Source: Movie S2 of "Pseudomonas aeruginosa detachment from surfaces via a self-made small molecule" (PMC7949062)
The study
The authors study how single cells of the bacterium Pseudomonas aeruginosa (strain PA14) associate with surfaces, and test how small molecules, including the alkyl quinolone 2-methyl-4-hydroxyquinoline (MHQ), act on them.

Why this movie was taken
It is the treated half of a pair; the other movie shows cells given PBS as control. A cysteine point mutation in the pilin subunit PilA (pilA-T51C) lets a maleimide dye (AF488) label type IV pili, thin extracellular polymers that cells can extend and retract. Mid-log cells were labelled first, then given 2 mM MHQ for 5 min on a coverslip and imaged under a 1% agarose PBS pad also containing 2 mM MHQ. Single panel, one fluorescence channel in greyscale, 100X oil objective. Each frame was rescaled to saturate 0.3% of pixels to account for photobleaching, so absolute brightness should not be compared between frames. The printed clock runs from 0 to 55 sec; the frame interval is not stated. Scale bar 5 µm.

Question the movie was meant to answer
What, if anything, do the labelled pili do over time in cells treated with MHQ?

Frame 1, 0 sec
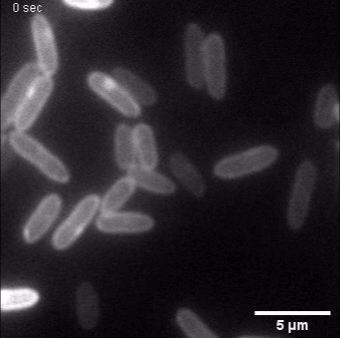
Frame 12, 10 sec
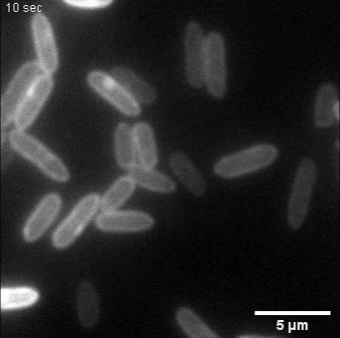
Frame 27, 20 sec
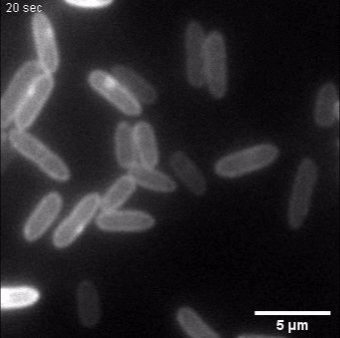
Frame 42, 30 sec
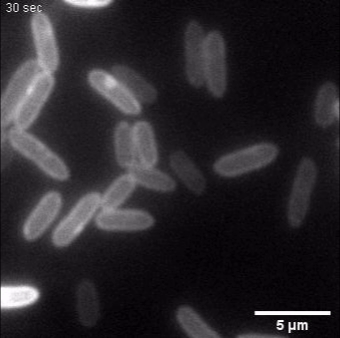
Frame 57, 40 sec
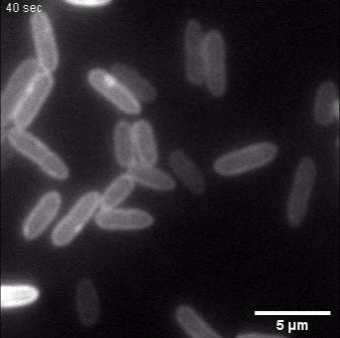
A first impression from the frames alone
The whole population is in a retracted state: no projecting pili, no frozen extended pili and no shed fibres, while labelled pilin stays in the envelope. Seen: in all sampled images from 0 to 55 sec, no filament projects from a pole or flank, none lies loose between cells, and most cells keep a labelled outline. Established: retraction returns labelled pilin to the inner-membrane pool, and cells without the retraction motor accumulate long pili. Inference: if MHQ had frozen pili in mid-cycle or blocked only retraction, some cells should carry static fibres. Their absence points to existing pili being pulled in, with new extension blocked or strongly reduced. An inhibitor that lets retraction finish but stops re-extension is more specific than general arrest of the machine. Filming starts after 5 min of exposure, so the last retraction is not seen.

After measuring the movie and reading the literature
MHQ-treated cells look bald; freezing not excluded
After five minutes in MHQ none of 23 measurable bacterial tips shows a visible pilus, while 21 of 35 untreated tips poke one out, but this single clip cannot show whether the drug let pili pull in and then stopped new ones.

The tests that would settle this claim are missing: nobody filmed the first five minutes, no pilT or pilB cells were treated, and ATP was not measured. What follows is limited to one field after five minutes in MHQ.

Pseudomonas pili are extended and pulled back at the poles. The first reader saw none in MHQ and argued that all had been retracted, with new extension blocked, and that this is more specific than general arrest.

The observation holds. The movie contains 12 distinct images 5 s apart, its PBS partner 8. I measured excess light just outside cell outlines. With each pole registered separately, 21 of 35 PBS poles brightened into a protrusion and 0 of 23 MHQ poles did. Synthetic 0.3-0.5 µm spikes added to the MHQ movie were recovered in two-thirds to all trials at amplitudes 0.10-0.20 of cell brightness, and almost never at 0.05. Zero of 23 still allows up to 12% active poles, which fits the paper's 4%. Labelled envelopes persist. About half of the cell contour was too crowded to score.

The two other absences carry little weight. Loose fibres are absent in PBS too. My static test finds only 1-5 of 24 added spikes of moderate brightness (17-21 of 24 bright ones), and finds no static pilus in PBS either. From single PBS images, instant freezing would leave one to three visible pili in this field; the chance of seeing none is 0.37 to 0.04.

Retraction followed by failed re-extension remains my preferred account (about 60%). A block of retraction alone is disfavoured, because losing the retraction motor gives hyperpiliated cells in Vibrio cholerae. Greater specificity than general arrest is not supported: motor-independent retraction and spontaneous depolymerisation are published for other type IV pili. The depolarisation test used an E. coli strain and shows a small shift with MHQ (81.6% to 71.4% in the polarised gate, against 0.066% with CCCP).

The source paper already reports the main effect, 77% of PBS and 4% of MHQ cells with any event, and Fig. 4G shows a bare MHQ cell. It does not say whether pili were retracted or stalled. The same inference, bald cells meaning extension blocked, was made for the phage protein PfsE in P. aeruginosa, and reduced piliation by small molecules is known. What is left is a modest addition: a likely resting state, and a clear experiment, filming MHQ addition in wild-type and pilT cells.

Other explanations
1. Immediate arrest with few pili out at that moment (about 15%). For: in PBS, 12 of 280 pole-images cross the single-image threshold (5 of 35 poles in the first image). That predicts 1.0 to 3.3 such poles among 23 in MHQ; the Poisson chance of seeing none is 0.37 to 0.04. Against: first-image estimate, and the bare Fig. 4G cell.
2. General or energetic shutdown in which retraction finishes first or fibres depolymerise passively (about 15%). For; depolarisation was tested only in an E. coli lptD strain, where the cells in the polarised gate fall from 81.6% untreated to 71.4% in MHQ against 0.066% with CCCP (Fig. S7B); ATP untested. Against: that shift is small and the authors read it as no depolarisation; growth after 10 min MHQ was unaffected; PA14 stays impermeable to TO-PRO-3 (0.86% against 1.07% untreated).
3. Pili too short, dim or quick for 5 s sampling (about 5%). For: spikes of amplitude 0.05 are missed. Against: PBS spikes are found at the same sampling; 5-min hand scoring gives 4% active cells.
4. Pili broken or shed (about 3%). Against: no loose fibres. But washed-off, dim or unfocused fibres would be missed, and PBS had the same handling.
5. Field choice, focus or scaling (about 2%). Against: similar noise in both movies, added spikes recovered, paper n=493.
A block of retraction alone, with extension intact, is disfavoured: loss of the retraction motor gives hyperpiliated cells in V. cholerae.

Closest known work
Nearest: PMC7949062 (opened, source), same cells and drug; reports loss of events, not the resting state or the step blocked.
PMC8764522 (opened): PfsE-expressing P. aeruginosa have no visible pili by electron microscopy, and the authors draw the same inference (bald means extension inhibited). Differs: a phage protein binding PilC, not a small molecule over minutes.
PMC8546689 (opened): quercetin inhibits PilB in vitro and lowers piliation of M. xanthus within 20 min. Differs: cells first sheared bald; population blot.
PMC10433872 (opened): phenothiazines inhibit T4P function in Acinetobacter and Pseudomonas; cites reduced piliation in N. meningitidis without loss of pilin expression. Differs: compound; no labelled live pili in the passages read.
PMC6821130 (opened) and PMC9815625 (opened): V. cholerae retraction-motor loss and motor-independent retraction; no drug.
Left as new: only a count-based statement that MHQ cells rest without resolvable pili at 5 min, plus the untested idea of a fast extension-side block.

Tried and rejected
A frame-difference count in a ring around cells separated the movies but was contaminated by drift and cell edges; replaced by an along-contour baseline and then by per-pole registration, which removed 1 of 22 PBS poles from the positive-only count and left MHQ at zero. Static peaks in the all-contour median map lie beside touching cells or near the field edge in both movies and were rejected. The one MHQ excursion above 5 grey levels (near y 72, x 104) shows no filament. The first spike-in run gave no output and was rerun. Absence of shed fibres as an MHQ effect was rejected because PBS shows none either. Absence of static pili as proof of retraction was rejected for low sensitivity. Pilin-pool brightness was not compared because frames are rescaled. Measurements against my reading: zero static pili in PBS medians, weak static recovery, Poisson chance up to 0.37, and the small DiOC2(3) shift in Fig. S7B.

